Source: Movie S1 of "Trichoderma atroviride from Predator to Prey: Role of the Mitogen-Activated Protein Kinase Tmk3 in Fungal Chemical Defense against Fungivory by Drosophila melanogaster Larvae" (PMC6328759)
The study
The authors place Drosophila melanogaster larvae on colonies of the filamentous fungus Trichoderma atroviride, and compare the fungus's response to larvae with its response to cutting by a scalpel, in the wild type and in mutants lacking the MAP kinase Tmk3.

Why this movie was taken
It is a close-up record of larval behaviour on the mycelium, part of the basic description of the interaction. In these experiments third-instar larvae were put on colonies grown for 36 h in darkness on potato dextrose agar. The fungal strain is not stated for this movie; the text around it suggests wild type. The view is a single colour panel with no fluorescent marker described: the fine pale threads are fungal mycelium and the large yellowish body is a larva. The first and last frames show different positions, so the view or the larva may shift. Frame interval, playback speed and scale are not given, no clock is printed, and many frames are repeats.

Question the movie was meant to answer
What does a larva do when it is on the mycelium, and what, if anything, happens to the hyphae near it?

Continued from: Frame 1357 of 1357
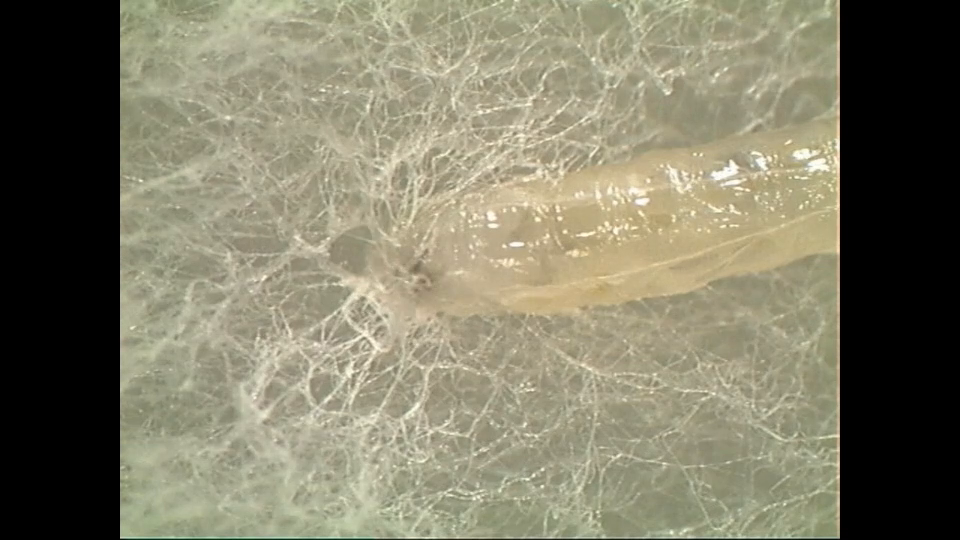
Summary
A *Drosophila* larva meets a living *Trichoderma* network whose hyphae can bend, stretch and break. Its anterior segments extend, swing and shorten, and its front end drags mycelium toward the mouth, probably with the hooks. Neither interval nor clock is given, so times are frame numbers.

In the first scene, the larva opens a thread-poor patch by frame 172, returns to its margins by 343 and makes a second patch by 514, partly on ground already sparse. It then turns away and briefly crawls (625), shortening again by 637. A cut by 643 introduces a taller aerial web, possibly with another animal. There the larva makes a full raking stroke (643–814) and burrows forward (973). While the plate or camera is moved (982), it draws its head back by about two-thirds of a trunk width relative to the hyphae (991). It then rakes sideways (1162), surges ahead (1333) and withdraws, leaving a small gap (1357). Many hyphae in this web tighten and slacken again, so contact displaces as well as damages. Neither scene shows fungal regrowth.

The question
The movie answers partly. The larva repeatedly probes and rakes the mycelium with its head, alternating this with short advances. Grazing is the best reading, because the head returns to the same margins and spots (172–343, 643–814) and leaves bunched hyphae and clearings there. A fixed body with a swinging head would not be enough: larvae also sweep the head when choosing a direction (PMC3156121), and hook and head movements probably serve both feeding and locomotion (PMC4068981). Swallowing is never visible.

Nearby hyphae are pulled taut, bunched, swept aside and locally cleared. Clearing is strongest in frames 172–625, and a smaller gap opens by 1357. Some hyphae are probably torn or eaten, but flattening, parting or wetting could contribute. Individual breaks, cytoplasmic leakage and fungal responses are unresolved. Without a scalpel cut or identified mutant for comparison, the movie cannot address Tmk3.

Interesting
First, hyphae beyond the mouth are strained. In the first mat, one backstroke shifts the growth ahead by just under a tenth of a trunk width, and it stays shifted from 499 to the cut. In the tall web, some hyphae stay taut against the head after the hooks move on (1162). Larvae may thus deliver stretch as well as cuts. I am confident of the strain, unsure that it signals. Pulling hyphae without breaking them, with calcium or ROS reporters, would test this.

Second, worked patches hold bright specks (172–625). They could carry saliva, hyphal fragments or leaked cytoplasm, and so chemical cues. In *T. atroviride*, extracellular ATP acts as a damage signal that triggers phosphorylation of Tmk1 and Tmk3 (PMC4240048). In *Aspergillus nidulans*, larval feeding but not artificial wounding raised the mould's killing of later larvae (PMC3758311). The specks are clear; their identity is a guess. Cytoplasmic GFP in the fungus, dyed larval saliva and sampling of the patches would separate these sources.

Third, the tall web often yields and springs back, with less obvious clearing than the first mat, whose dragged growth did not recoil. Aerial architecture might limit grazing damage. Confidence is low, since animal, duration and visibility may differ. Filming matched larvae on mats of different height, while measuring biomass loss and labelled fungus in the gut, would test it.

